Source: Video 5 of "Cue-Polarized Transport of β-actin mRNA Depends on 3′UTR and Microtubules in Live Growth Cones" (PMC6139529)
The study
The authors film fluorescent β-actin mRNA in cultured Xenopus laevis retinal ganglion cell axons and growth cones, and test how the guidance cue Netrin-1 and the cytoskeleton affect its movement.

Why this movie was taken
It belongs to the dual-colour live imaging of mRNA and microtubules. Magenta is synthetic Cy3-labelled β-actin mRNA, seen as granules; green is EB1-GFP, a protein that tracks the plus ends of growing microtubules. Left panel: "Basal". Right panel: "Colchicine+Netrin-1" (colchicine is a microtubule drug; Netrin-1 was bath-applied in such tests). The panels appear to show the same growth cone, but this is not stated. Spinning-disc confocal. Each panel has its own clock: both start at 0, the left reads about 2 min 3 s and the right about 4 min 51 s in the last frame, so equal frames are not equal times. It is not stated whether both channels were recorded throughout. Scale bars 7 µm.

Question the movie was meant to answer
How do the mRNA granules and EB1-GFP signal behave in the growth cone in each of the two conditions?

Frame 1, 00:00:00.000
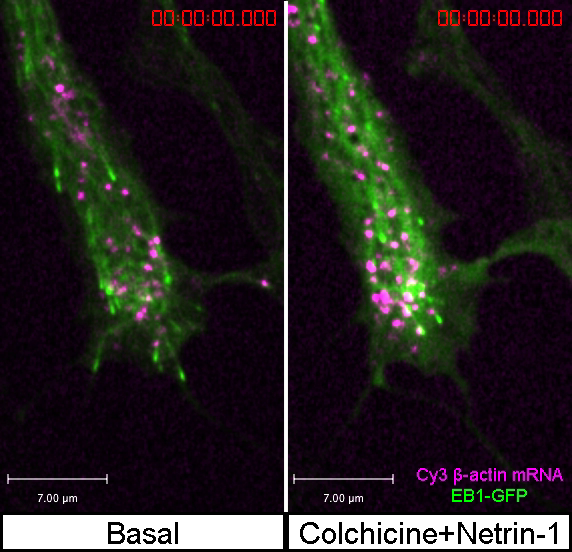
This is the tip of a retinal ganglion cell axon, where a microtubule-filled shaft opens into a growth cone with thin filopodia. EB1 binds the freshly added tubulin at growing microtubule plus ends, so a comet marks active polymerisation. β-actin mRNA travels in RNA-protein granules, thought from other work to use motors on microtubules; in these neurons Netrin-1 is known to promote local β-actin synthesis during steering. Colchicine binds tubulin and blocks its assembly, so the experiment asks how far granule supply and movement under Netrin-1 depend on dynamic microtubules.

In the basal state microtubules are growing toward the periphery: elongated EB1 comets line the shaft, and several reach the growth cone's leading edge and filopodial bases. mRNA granules are scattered along the shaft and gathered in the central domain, with one out in a side process.

Under colchicine plus Netrin-1, EB1 is more diffuse and comets are fewer and stubbier, suggesting that much of it has lost growing ends to bind. A few short comets remain near the central domain, so assembly is probably not fully blocked. Granules are packed more densely and brightly there, perhaps through Netrin-1-driven accumulation or impaired export, though focus or time could contribute. One frame cannot show movement.

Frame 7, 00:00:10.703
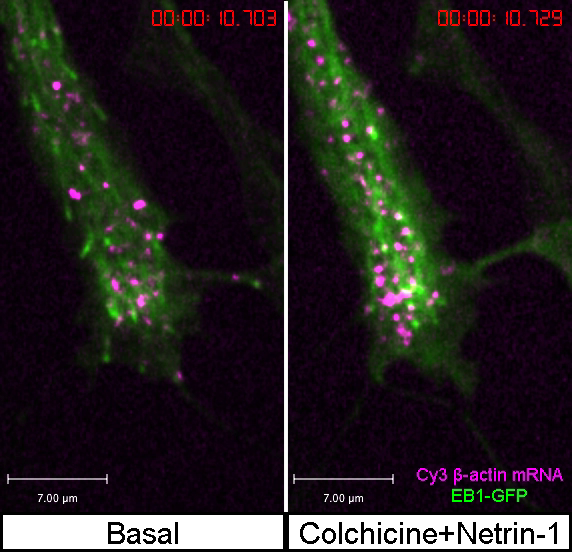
In the basal growth cone, microtubules are still growing toward the tip. One EB1 comet along the shaft margin advances about 2 µm in 10.7 s (roughly 0.2 µm/s), while comets at the filopodial bases fade, suggesting that those microtubules pause or shrink at the periphery. β-actin mRNA granules move in both directions. Two in the shaft drift slightly tipward until they can no longer be resolved, by clustering or overlap. Another appears by about 5 s beside an EB1 comet at a filopodial base and remains as the comet weakens. The side-process granule moves about 2 µm back toward the growth cone while an EB1 spot stays farther out, consistent with minus-end-directed transport, though actin flow could contribute.

Under colchicine plus Netrin-1, the central domain stays crowded with granules, yet shaft granules shift position, so mobility is not abolished. The outermost short comet disappears and EB1 remains mostly in the shaft and central domain, fitting weakened microtubule growth into the periphery.

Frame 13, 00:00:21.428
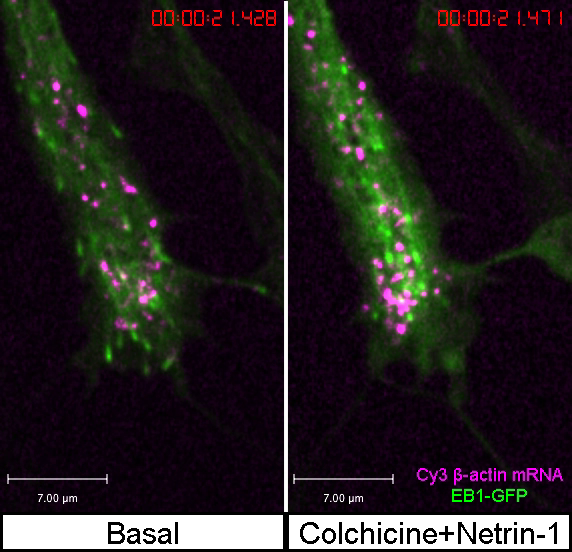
Basal granule traffic now shows a brief run that microtubule growth alone would struggle to explain. One β-actin mRNA granule separates from a pair at the shaft margin and moves about 4–5 µm into the central domain in roughly 5 s, fastest mid-run. At nearly 1 µm/s on average, it far outpaces the shaft-margin EB1 comet (still about 0.2 µm/s), so it is probably motor-driven along an existing microtubule rather than carried on a growing tip. Granules on the opposite margin shift, pair and separate, with a net drift back up the shaft. EB1 comets again line the leading edge, suggesting that microtubules repeatedly probe the periphery, while the filopodial-base granule is lost from view.

Under colchicine plus Netrin-1, granules still rearrange in the shaft, and the dense central cluster persists. Short EB1 patches remain in the shaft and central domain, one with little net advance, whereas peripheral EB1 is mostly diffuse. This fits impaired but incompletely blocked assembly.

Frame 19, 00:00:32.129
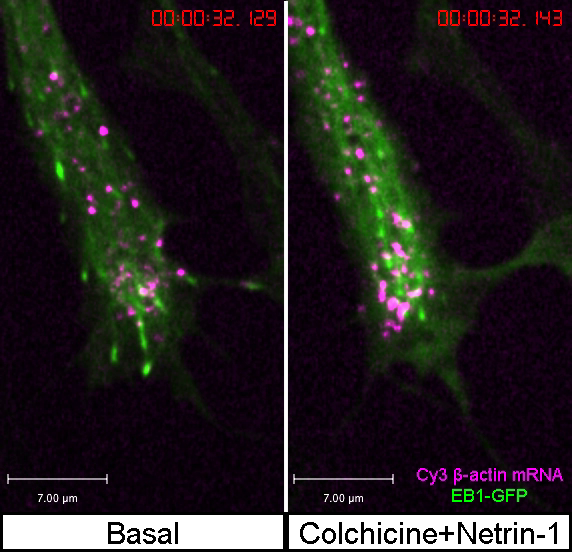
In the basal growth cone, microtubules are extending to the leading edge and the base of the side process, and β-actin mRNA is entering the second route. By about 29 s a granule lies at that base behind an EB1 comet. Both move outward at roughly 0.3–0.4 µm/s, the granule closing in, so it is probably transported along the same microtubule or bundle. Within the growth cone, a long EB1 streak reaches the edge and its tip stalls there, yet a granule on the streak does not follow. Growing ends alone therefore do not carry mRNA outward. A large shaft granule runs tipward about 3 µm in 3.6 s, pauses, then backs up about 1 µm, as expected if opposing motors or changing attachments share it.

Under colchicine plus Netrin-1, granules rearrange within the central cluster, while one prominent shaft granule barely moves. Short EB1 patches persist centrally, but neither comets nor granules visibly enter the periphery or side process, linking poor microtubule entry with mRNA confinement, though not proving cause.

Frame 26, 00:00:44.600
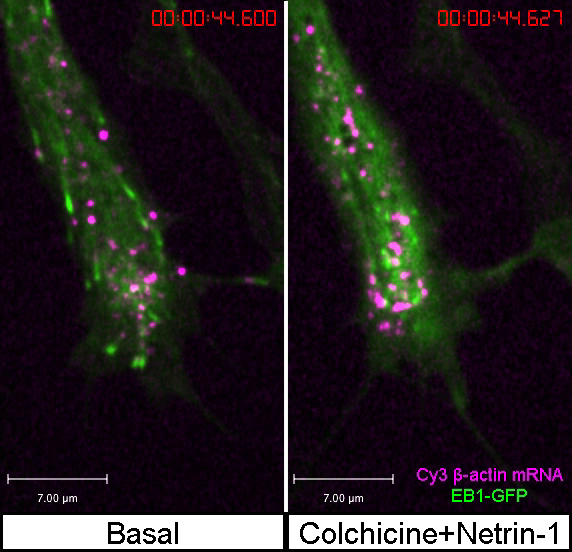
In the basal growth cone, microtubule assembly and β-actin mRNA transport separate further. New EB1 comets run down the shaft's far margin at about 0.3 µm/s, passing a granule that had drifted some 1.5 µm to that margin and then stopped. A passing growing end is therefore not enough to move mRNA. At the side-process base, the EB1 comet disappears by about 39 s and the granule behind it stalls without following farther out, perhaps because its track stopped growing or shrank, or because its motors paused. At the leading edge, EB1 streaks shorten into stubs that slip slightly back, as expected if growth slows against the edge or actin flow pushes back. Several granules now line the streak's path behind the stub, so mRNA can use that route without keeping up with the tip.

Under colchicine plus Netrin-1, microtubule growth is sparse but not absent. One EB1 comet along the flank of the central domain advances about 1.2 µm in 7 s (0.18 µm/s, close to the basal rate), leaving behind two granules that stay put, then stalls and fades by 0:43. The outermost short EB1 patch gives way to diffuse signal, consistent with lost polymerisation there. Granules reshuffle within the central cluster and clump in the shaft, but none visibly passes the central domain.

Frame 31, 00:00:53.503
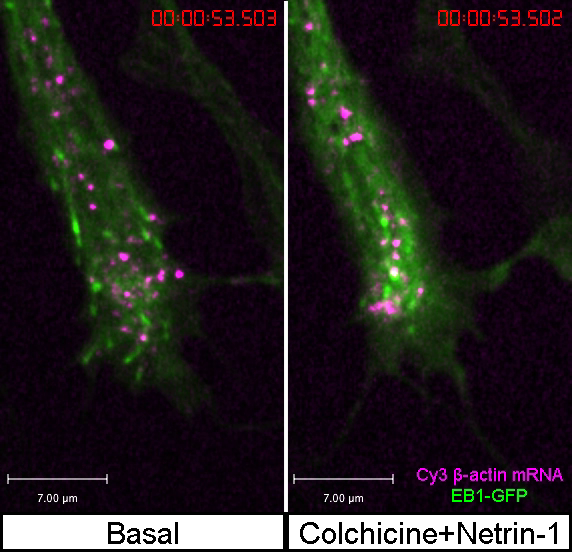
In the basal growth cone, microtubules push into the periphery again, so the stalls noted earlier are temporary. The stubs at the leading edge give way to elongated EB1 comets, one advancing at about 0.25 µm/s to the margin, probably after rescue or the arrival of new growing ends. β-actin mRNA stays behind these tips. In the shaft, two neighbouring granules step back together by about 1 µm in under 2 s and then pause, while the EB1 comet on the nearby margin continues tipward at about 0.2 µm/s. Their shared step suggests minus-end-directed transport on the same track or carrier. The granule at the side-process base remains held there as others gather behind it.

Under colchicine plus Netrin-1, one central EB1 patch advances less than 1 µm and then stalls, fitting brief residual assembly. Central granules form a file, perhaps along a surviving microtubule bundle. The outermost granules disappear, through inward movement or loss of focus, and none visibly enters the periphery.

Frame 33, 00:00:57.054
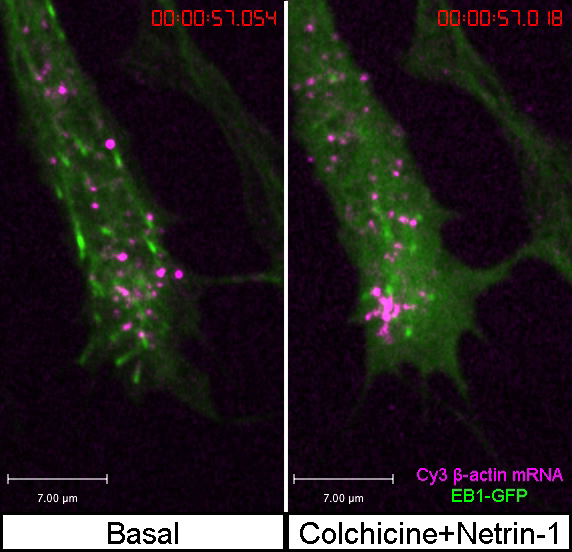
In the basal growth cone, growing microtubules keep passing β-actin mRNA granules that stay put. The EB1 comet on the shaft margin advances about 1 µm, roughly 0.3 µm/s. On the opposite margin, another EB1 comet becomes distinct just tipward of a large granule that barely moves, again showing that a nearby growing end does not guarantee transport. A granule farther up the shaft drifts about 0.8 µm tipward, while the one at the side-process base stays fixed, perhaps tethered or lacking an active motor. Comets at the leading edge make only small outward shifts.

Under colchicine plus Netrin-1, the focal plane appears to shift, so the suddenly more diffuse EB1 and altered granule pattern cannot be read as sudden disassembly or transport. Even so, granules remain in a branched central cluster, now seen extending somewhat farther tipward, with a few short EB1 patches and none in the filopodia. The shift makes focus a likelier cause of the earlier granule disappearance, and weakens the idea that the granule file marked a stable bundle.

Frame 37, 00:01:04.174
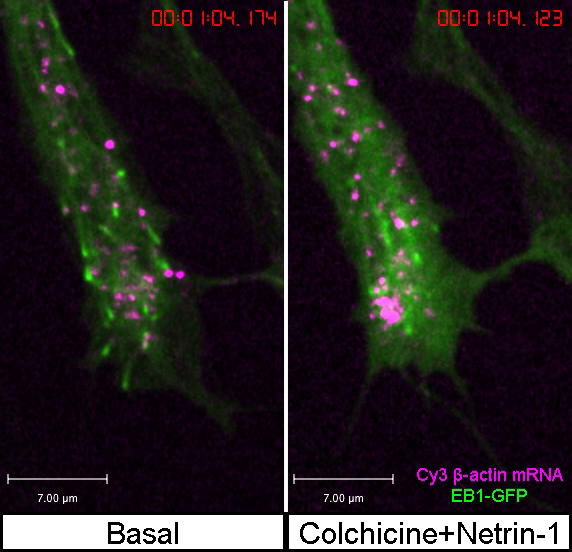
In the basal growth cone, microtubule growth continues at an unchanged pace: the EB1 comet on the shaft margin moves about 2 µm tipward (0.25–0.3 µm/s), while the large granule on the opposite margin stays put. At the side-process base, the outer β-actin mRNA granule remains fixed, but a second granule ends up closer behind it, with EB1 comets along the margin leading there. This looks like a local stopping point where mRNA accumulates, though both granules are not resolved throughout. At the leading edge an EB1 streak persists with little forward gain, fitting growth held at the edge.

Under colchicine plus Netrin-1, short central EB1 streaks sharpen and then dim without clear advance, so some ends survive but elongate poorly. One comet is an exception: near the side process it grows about 1.4 µm to the axon margin in 5 s (0.26 µm/s, the basal rate) and stops there. The block is therefore incomplete, with a few ends still growing normally. Two shaft granules separate from about 0.6 to 1.4 µm in under 2 s, so motion persists locally. The central cluster appears more compact, but changing focus could contribute, and no granule visibly leaves for the periphery.

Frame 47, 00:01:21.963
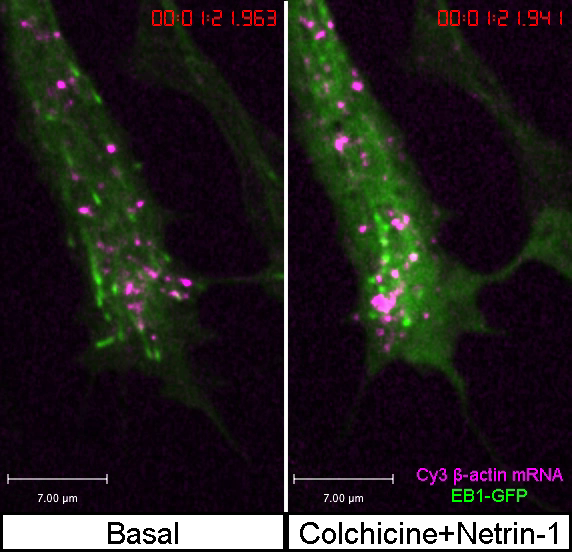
In the basal growth cone, microtubules again grow past β-actin mRNA held at the side-process base. An EB1 comet emerges beyond the outer granule, advances roughly 1 µm in 7 s, stalls and vanishes, while that granule shifts under 1 µm outward. Others form a short file behind it, supporting a local holding point that refills from the central domain, probably along shared microtubules. EB1 comets also line up along the opposite margin, as expected for successive plus ends in a bundle. At the leading edge, one comet swings until nearly parallel to the edge, probably because actin deflects the growing microtubule; two others reach the front with mRNA behind them.

Under colchicine plus Netrin-1, short EB1 patches persist in a central row with little net advance. The granule cluster loosens transiently, and small granules appear about 2 µm tipward of it, near the front. Confinement is therefore less strict than I suggested, though changing focus may contribute; none visibly enters the filopodia.

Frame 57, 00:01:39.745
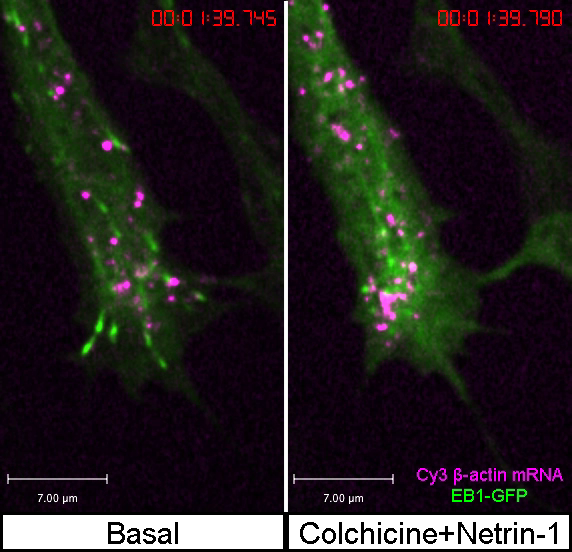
In the basal growth cone, outward growth resumes at the front. The comet lying along the edge persists until about 1:27; by 1:31 EB1 comets point outward and then reach the margin, probably as new plus ends replace it or the microtubule reorients. A neighbouring comet reaches the front by 1:25.5 and stays almost level for 14 s, with β-actin mRNA still behind it, so the edge often holds growing ends.

In the shaft, one granule appears by 1:25.5 and then stays put while comets grow nearby, suggesting anchoring or inactive motors. The outer side-process granule is not truly fixed, as I had suggested: it slips back almost 1 µm, about 0.05 µm/s, slow enough for actin flow. Faint mRNA appears beyond it, later beside EB1, so a little may pass this holding point.

Under colchicine plus Netrin-1, the central granule cluster changes shape but persists, with small granules just tipward of it. Short EB1 patches remain central and dim without reaching the edge, and no granule visibly enters the filopodia.

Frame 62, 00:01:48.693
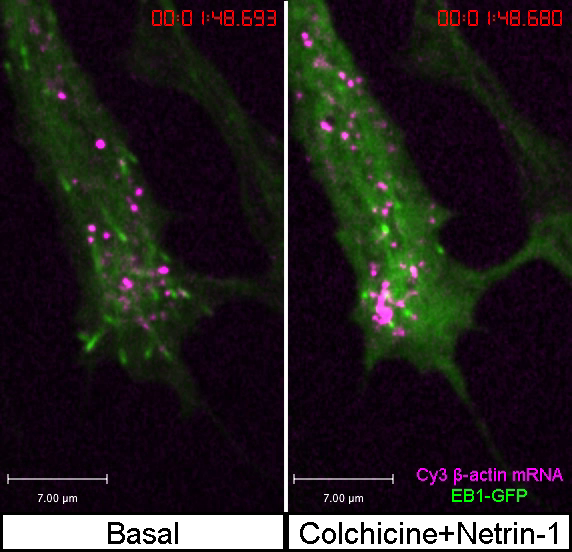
In the basal growth cone, microtubules and β-actin mRNA move in opposite directions at the side-process base. One EB1 comet overtakes the outer granule, and another farther out advances about 1 µm at 0.3 µm/s, then stalls and fades. Meanwhile the outer granule slips back about 1 µm (0.1 µm/s), and a smaller one beyond it also retreats. This fits actin retrograde flow or slow minus-end-directed transport. The holding point I proposed is therefore not spatially fixed.

In the shaft, an EB1 comet grows about 2.5 µm (0.3 µm/s) alongside a granule that does not follow it. At the front, one comet again bends along the edge, while a neighbour advances about 2 µm toward it. Growth thus continues at its usual rate, with its outcome varying at the boundary.

Under colchicine plus Netrin-1, EB1 patches remain central with little net advance, apart from one spot newly visible at the margin. The granule cluster changes shape and persists; shaft granules rearrange, but none visibly enters the filopodia.

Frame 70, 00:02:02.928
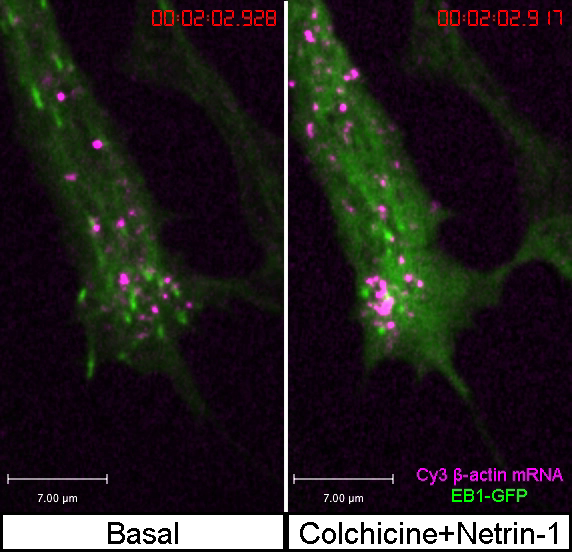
In the basal growth cone, a growing microtubule now pushes into the base of a filopodium. The comet at the front corner straightens from oblique to forward-pointing and its tip gains about 2 µm over the interval (0.15 µm/s, slower than in the shaft), probably against the actin network. Other front comets fade as theirs persists. In the shaft, a train of EB1 comets advances at about 0.2 µm/s past two β-actin mRNA granules that barely move. At the side-process base, mRNA redistributes: one granule shifts tipward under 1 µm and another becomes visible at the margin, so some mRNA does reach the edge.

Under colchicine plus Netrin-1, two EB1 patches persist for 14 s, one fixed beside the granule cluster and one creeping under 0.5 µm. I read such patches as residual assembly, but they could equally be EB1 on stalled ends or lattice. A shaft granule appears to edge tipward about 1 µm and then back, while the cluster loosens and reforms without any granule visibly entering the filopodia.

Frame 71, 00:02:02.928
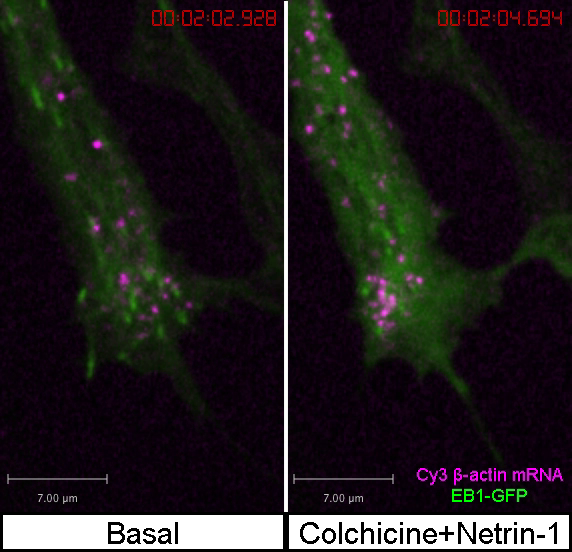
Under colchicine plus Netrin-1, β-actin mRNA stays confined to the central domain while only 1.8 s passes. The bright mass there can now be read as a branched file of separate granules, so it is probably many distinct RNA-protein particles crowded together rather than one fused body. Granules in the lower shaft and beside the cluster hold their positions. EB1 patches and granules look weaker, but this is a display change: the held basal image and even the scale bars lose their brightest signal in the same step. It says nothing about microtubule disassembly or mRNA dispersal.

The EB1 patch next to the cluster stays in place, but at basal growth rates an end would advance only about 0.5 µm in this time, so this adds little evidence for stalling. No granule visibly enters the filopodia. The basal recording has ended and its last frame is held, so its stillness does not mean that growth or transport has stopped.

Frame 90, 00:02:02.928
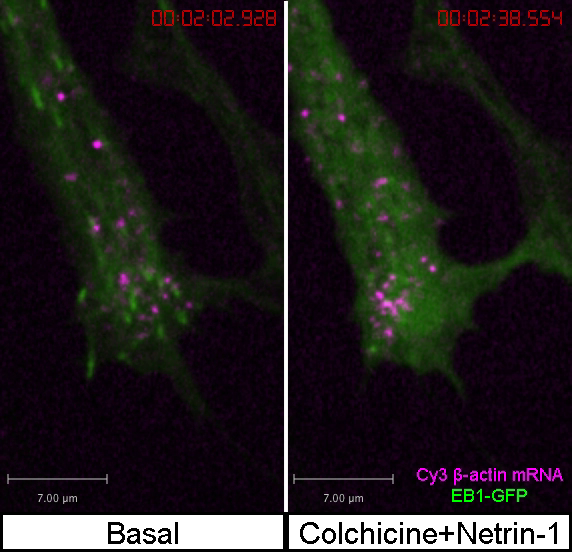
Under colchicine plus Netrin-1, a microtubule can still grow to the edge. The short EB1 patch just tipward of the granule cluster runs about 1.9 µm to the front corner between 2:05 and 2:10 (0.35 µm/s, at least basal speed). It stalls at a filopodial base and is still there at 2:38, having slipped back by less than 1 µm. Assembly is therefore rare rather than abolished. Faint β-actin mRNA granules appear on the same path by 2:10, one within about 1 µm of this EB1, until about 2:19. A little mRNA may follow this route, though none visibly enters the filopodium. Another EB1 patch, beside the cluster, disappears by 2:22.

The flank lamella spreads outward by about 1.4 µm until roughly 2:17, then withdraws about 1.7 µm by 2:38 while the side-process base broadens. This looks like a protrusion–retraction cycle. In other cells, microtubule loss releases GEF-H1 and activates Rho-driven contraction [PMC7399486], a possible but untested contributor. Near 2:20 the thick front filopodium separates into a short branch and a long thin strand that persists, so two filopodia have probably unzipped rather than one shortened. The main mRNA cluster stays central, compacting and then opening; two granules near the side-process base shift outward by about 1 µm in 34 s, perhaps carried with reshaping cytoplasm.

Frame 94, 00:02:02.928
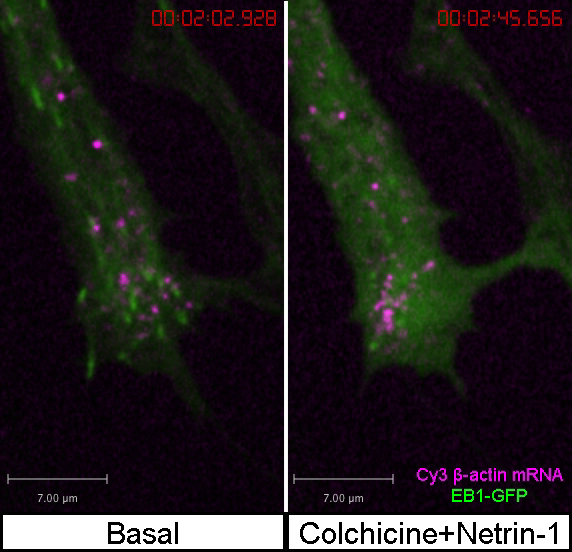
Under colchicine plus Netrin-1, the growth cone has stopped pulling in: the flank, the short front filopodium and the side-process base barely change over 7 s, so the retraction came as an episode rather than a steady collapse. β-actin mRNA granules keep rearranging inside this nearly still outline. The branched central cluster tightens, then becomes a file along the axon axis, its densest part lying just under 1 µm farther tipward.

In the shaft, one granule steps about 1 µm toward a neighbour in under 2 s while that neighbour stays put. This argues against whole-axon drift and suggests different local attachments, though confined diffusion could also produce such a step. The side-process-base pair no longer moves outward, as expected if reshaping cytoplasm had carried it.

The front-corner EB1 patch stays within about 0.3 µm for another 7 s, when basal growth would cover about 2 µm. It reached this corner by growing, but EB1 normally leaves a stopped end within seconds, so after more than 30 s it probably marks very slow assembly or EB1 held there in another way. No granule visibly enters the filopodia.

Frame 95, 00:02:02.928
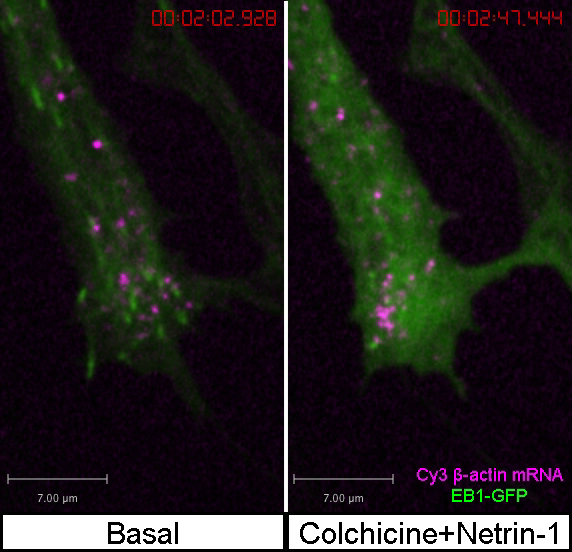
Under colchicine plus Netrin-1, β-actin mRNA granules keep making short local moves over 1.8 s while the growth cone's outline holds still. One shaft granule shifts about 0.6 µm tipward (roughly 0.35 µm/s) as the side-process-base pair barely moves, again pointing to independent movement rather than whole-axon drift. A brief motor-driven step on a surviving microtubule or confined diffusion could produce it. The central file gathers into a compact mass with separate granules trailing behind, so its shape is short-lived although the accumulation persists.

One granule becomes distinct beside the front-corner EB1 patch, about 1 µm tipward of the mass. It may have come from there, but its path is not resolved and focus could have revealed it. The patch itself stays put. Diffuse EB1 brightens almost everywhere, more like a focus or intensity fluctuation than renewed polymerisation, since no new comets accompany it. No granule visibly enters the filopodia.

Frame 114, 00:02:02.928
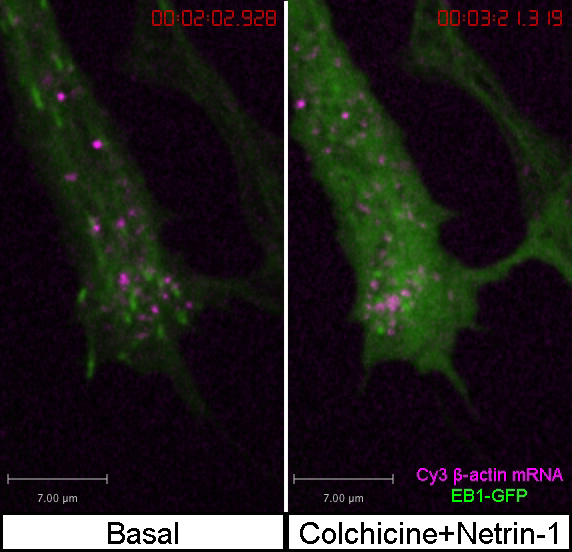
Under colchicine plus Netrin-1, the central β-actin mRNA accumulation is slipping back from the front. Over 34 s its densest part opens, re-forms and ends about 1 µm farther back, and the front-corner EB1 patch retreats a similar distance (about 0.03 µm/s). Such slow shared movement suggests that both ride on reshaping or actin-coupled cytoplasm, although the cluster's changing shape makes its drift uncertain. A second EB1 patch beside the cluster shifts under 0.5 µm throughout, supporting EB1 bound to stalled or very slowly growing microtubules.

The side-process-base granules move about 1 µm tipward by 2:58, stay for some 12 s, then edge inward and dim. One upper-shaft granule stays almost fixed throughout, so the axon is not drifting as a whole.

By 3:05 a small granule appears in the flank lamella, well lateral to the cluster, so confinement is biased rather than absolute. A front filopodium lengthens by roughly 1 µm late on, so the front can still protrude, without visible EB1 or mRNA entry.

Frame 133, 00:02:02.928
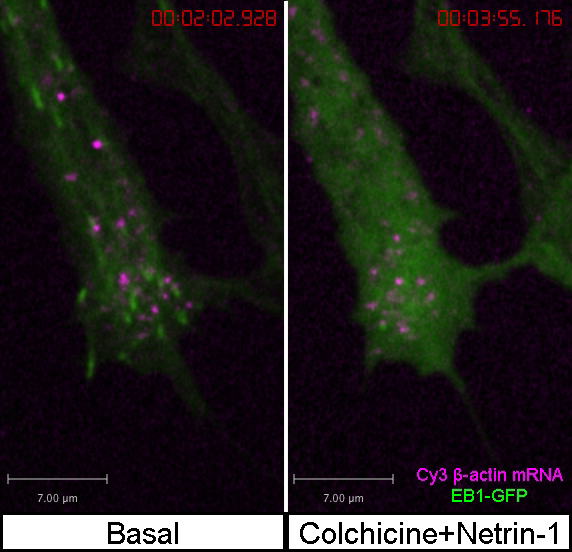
Under colchicine plus Netrin-1, the dense β-actin mRNA accumulation loosens rather than simply sliding back. It remains compact until about 3:32, thins through 3:44, and by 3:55 is mostly separate granules across the central domain. One granule just behind it stays within roughly 0.3 µm from 3:32 onward, so the growth cone is not drifting as a whole; some particles are probably anchored while neighbours diffuse or make short transport steps. Because mRNA and diffuse EB1 both dim, focus loss or bleaching probably exaggerates the dispersal.

By 3:49 a granule lies near the front corner, at a filopodial base, and one is still there at 3:55. mRNA can therefore approach the edge without a visible EB1 comet, although none is seen inside a filopodium. The persistent EB1 patches fade without renewed comets, consistent with little microtubule growth. The opposite front filopodium appears about 3 µm longer, fitting continued actin-based protrusion, unless its faint distal part merely came into focus.

